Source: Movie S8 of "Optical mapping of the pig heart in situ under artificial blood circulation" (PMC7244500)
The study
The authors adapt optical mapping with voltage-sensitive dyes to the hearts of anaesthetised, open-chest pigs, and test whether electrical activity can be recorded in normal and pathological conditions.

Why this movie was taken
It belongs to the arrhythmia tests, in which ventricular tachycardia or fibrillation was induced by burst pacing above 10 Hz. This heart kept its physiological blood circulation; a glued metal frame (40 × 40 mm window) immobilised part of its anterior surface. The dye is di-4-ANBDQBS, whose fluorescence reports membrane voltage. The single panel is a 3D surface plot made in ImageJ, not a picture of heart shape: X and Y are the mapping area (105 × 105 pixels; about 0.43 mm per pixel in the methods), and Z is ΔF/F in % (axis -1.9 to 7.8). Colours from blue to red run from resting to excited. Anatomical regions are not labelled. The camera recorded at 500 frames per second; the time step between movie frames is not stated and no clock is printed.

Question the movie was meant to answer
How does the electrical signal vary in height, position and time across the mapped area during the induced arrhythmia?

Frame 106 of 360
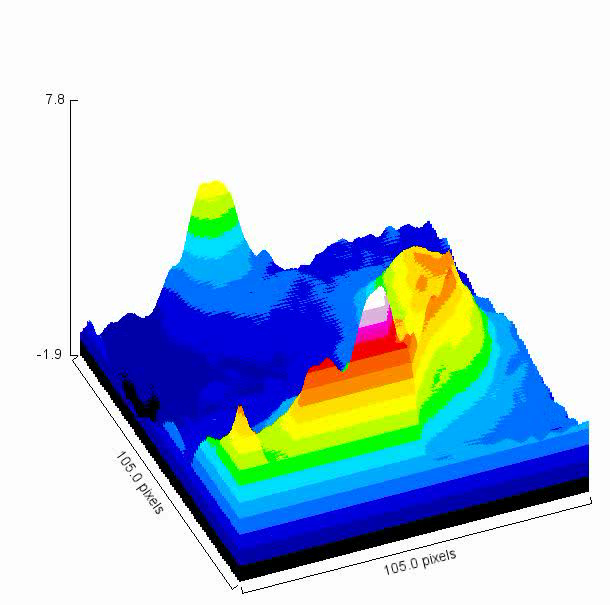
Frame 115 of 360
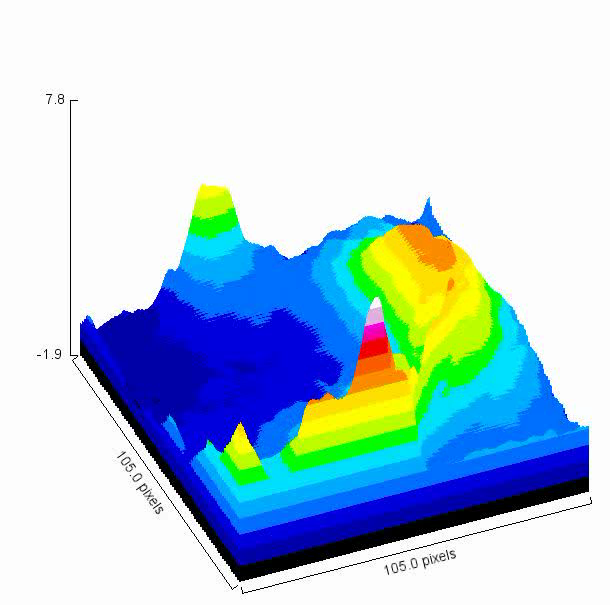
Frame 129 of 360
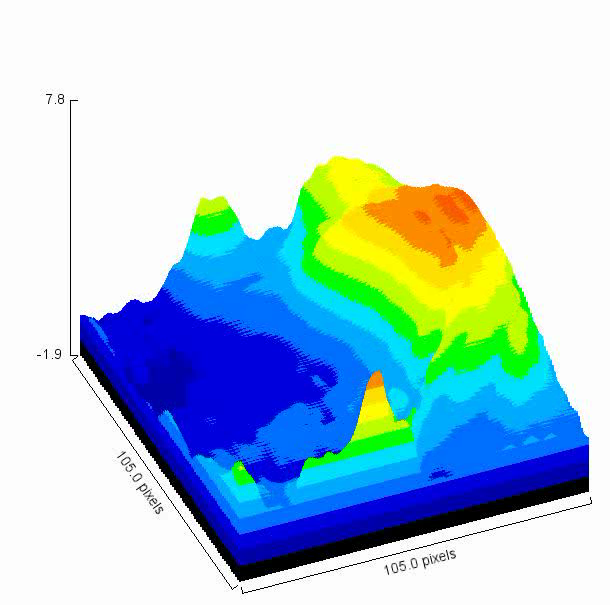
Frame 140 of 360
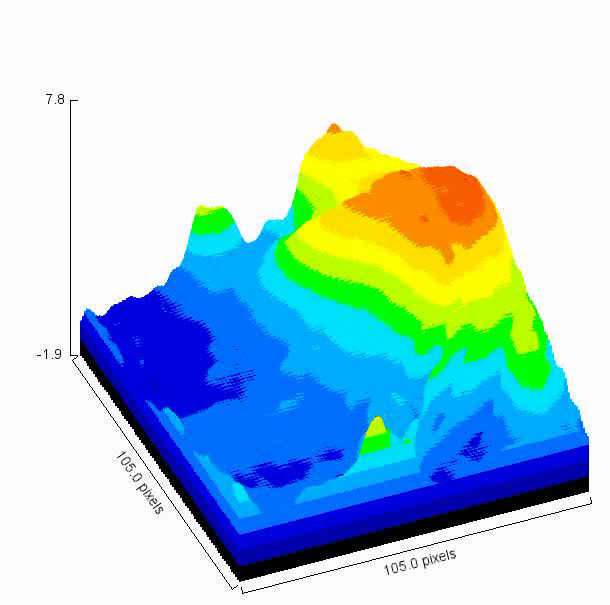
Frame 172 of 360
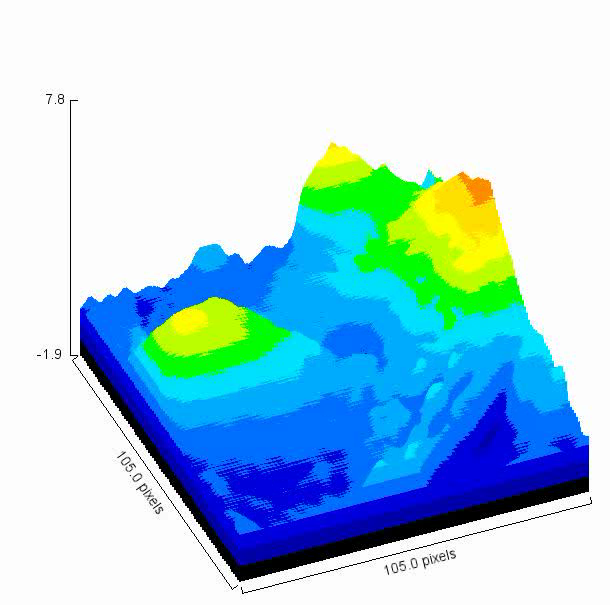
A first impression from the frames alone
The outer far-side summit returns on schedule although the inner dome said to feed it is missing. Seen: on pass 1 an inner dome grows on the crest's far flank (frames 103-115). The outer part beside the starting-edge peak then rises from a low foot (115) to mid-scale (124) and to a tall summit (140). On pass 2 the outer part again shows a low foot at 288 and mid-scale at 298-299, about 173-174 frames later. No comparable inner dome appears; the inner muscle stays low. Inference: the outer summit may not be downstream of the surface turn around the crest. It may have its own input, from deeper muscle or from outside the window, running at the same cycle as the front crest. This weakens the notes' reading of a single surface wave turning along the far side. On pass 1 the 'turn' could be two activations that happened to be adjacent. Tall crests hide part of the inner muscle, so some inner activity may be missed.

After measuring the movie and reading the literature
Missing heart wave was hidden by the plot
In a 3D plot of one arrhythmic pig heart, an inner wave that seemed missing on the second turn was hidden behind a tall foreground peak: when that part of the muscle came back into view it was already raised, though less than on the first turn.

During an induced arrhythmia in an open-chest pig heart, excitation enters the mapped window from the left, builds a crest at the near edge, and goes on up the right side to the far edge. The first reader saw the outer far summit return on the second turn without the inner dome that should feed it, and suggested a separate input. What cannot be tested here comes first: the inner upstroke on the second turn is never in view, no depth signal exists, and there are only two turns in one heart.

The movie is a 3D plot, so tall near muscle can hide muscle behind it. Because colour gives height, every visible screen point can be put back in its true place. I did this for all frames. On synthetic surfaces the decoder recovered hidden-side domes to about half a band and invented no inner activity where there was none.

The summit does return: median half-level in 84 summit cells is frame 120, then 282, against 171 frames between crests. It is smaller the second time. But the inner muscle is not quiet. Of 195 inner cells, all 195 were out of sight at some time on the second turn, and all 195 were raised when they reappeared. By frame 284, 152 had been seen above half of their visible peak, none was seen still below, and 43 were still hidden. In the raw frames this is the yellow-green flank in the notch of the front wall. So the inner muscle was already up, mostly past its peak, as the summit rose. How long before is only bracketed.

Part of the observation survives. Inner excitation is lower and narrower on the second turn, and a patch to the left of the dome stays near 4 bands against 8-9.5. A full-size dome would have stayed partly visible, so the plot is not the whole story. Some measurements lean the other way: summit times are more spread, far-right cells peak with or after the summit, and amplitude dips and then recovers at the far edge, near the decoding error. A second, deep input is therefore possible but unsupported.

The authors already plot waves turning up the right side (Fig. 6a), show beat-to-beat amplitude changes, and read low beats as incomplete transmural activation. Near-infrared dye signals come from several millimetres deep, so a lower height could mean less wall excited; that is inference here. Movies S1 and S9 cannot test repetition. Verdict: mostly a projection artefact over a weaker second beat of a kind the paper reports. Original pixel traces would settle the hidden timing.

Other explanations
1) Separate deep or out-of-window input to the outer summit (about 12 %). For: amplitude on pass 2 falls to about 5 bands at rows 9-15 and rises to 7.5 at row 3; wider spread of summit times; crest-to-summit delay 62 frames against 71; low inner-left patch; authors suspect intramural spread. Against: net pass-2 to pass-1 ratios are .36-.56 there with about 0.1 error, the far edge is also larger on pass 1, and 136 of 195 inner cells are seen raised by frame 284. Not excluded: needs depth electrodes or raw traces.
2) True absence of inner activity (under 3 %). Against: 195 of 195 cells raised; decoder invents none.
3) Projection alone, no biological change (about 5 %). Against: a pass-1 dome composited behind the near rows of pass 2 stays 0.20-0.56 visible (own frame 0.34-0.63), though that test used gap-filled maps; summit and inner patch are lower in plain view.
4) Motion or light scatter adding to heights: authors concede residual contraction artefact; cannot be tested from a rendered plot.

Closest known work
Nearest: PMC7244500 (source, opened): same experiment, turning route, beat-to-beat amplitude change and intramural reading. Left over: only the two-pass bookkeeping, and that the plot hides the inner upstroke. PMC7698624 (opened, passages): same group's review; frame leaves motion artefact and restricts the view; no such sequence in the passages read. PMC4400155 (opened, passages): di-4-ANBDQBS in rabbit, 90 % of signal from within 4.83 mm of the surface, so height can reflect how much wall is excited; stimulated, not arrhythmic, hearts. PMC4637469 (opened, passages): simulated rabbit VF where surface patterns hide complex intramural filaments; general support, not this case.

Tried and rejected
First decoder run gave no output. The second left false red outlines along silhouettes, removed by dilating the background. Automatic pass-2 half-crossings at occluded sites caught the repolarising pass-1 signal before frame 210 and were not used. The pass-2 activation map at a fixed threshold is too patchy at the far side. Occlusion as the whole explanation was tested by compositing and rejected. The no-dome control of a check was hidden at the point read, so it was replaced by a check. Frames were not converted to ms because no clock is printed.

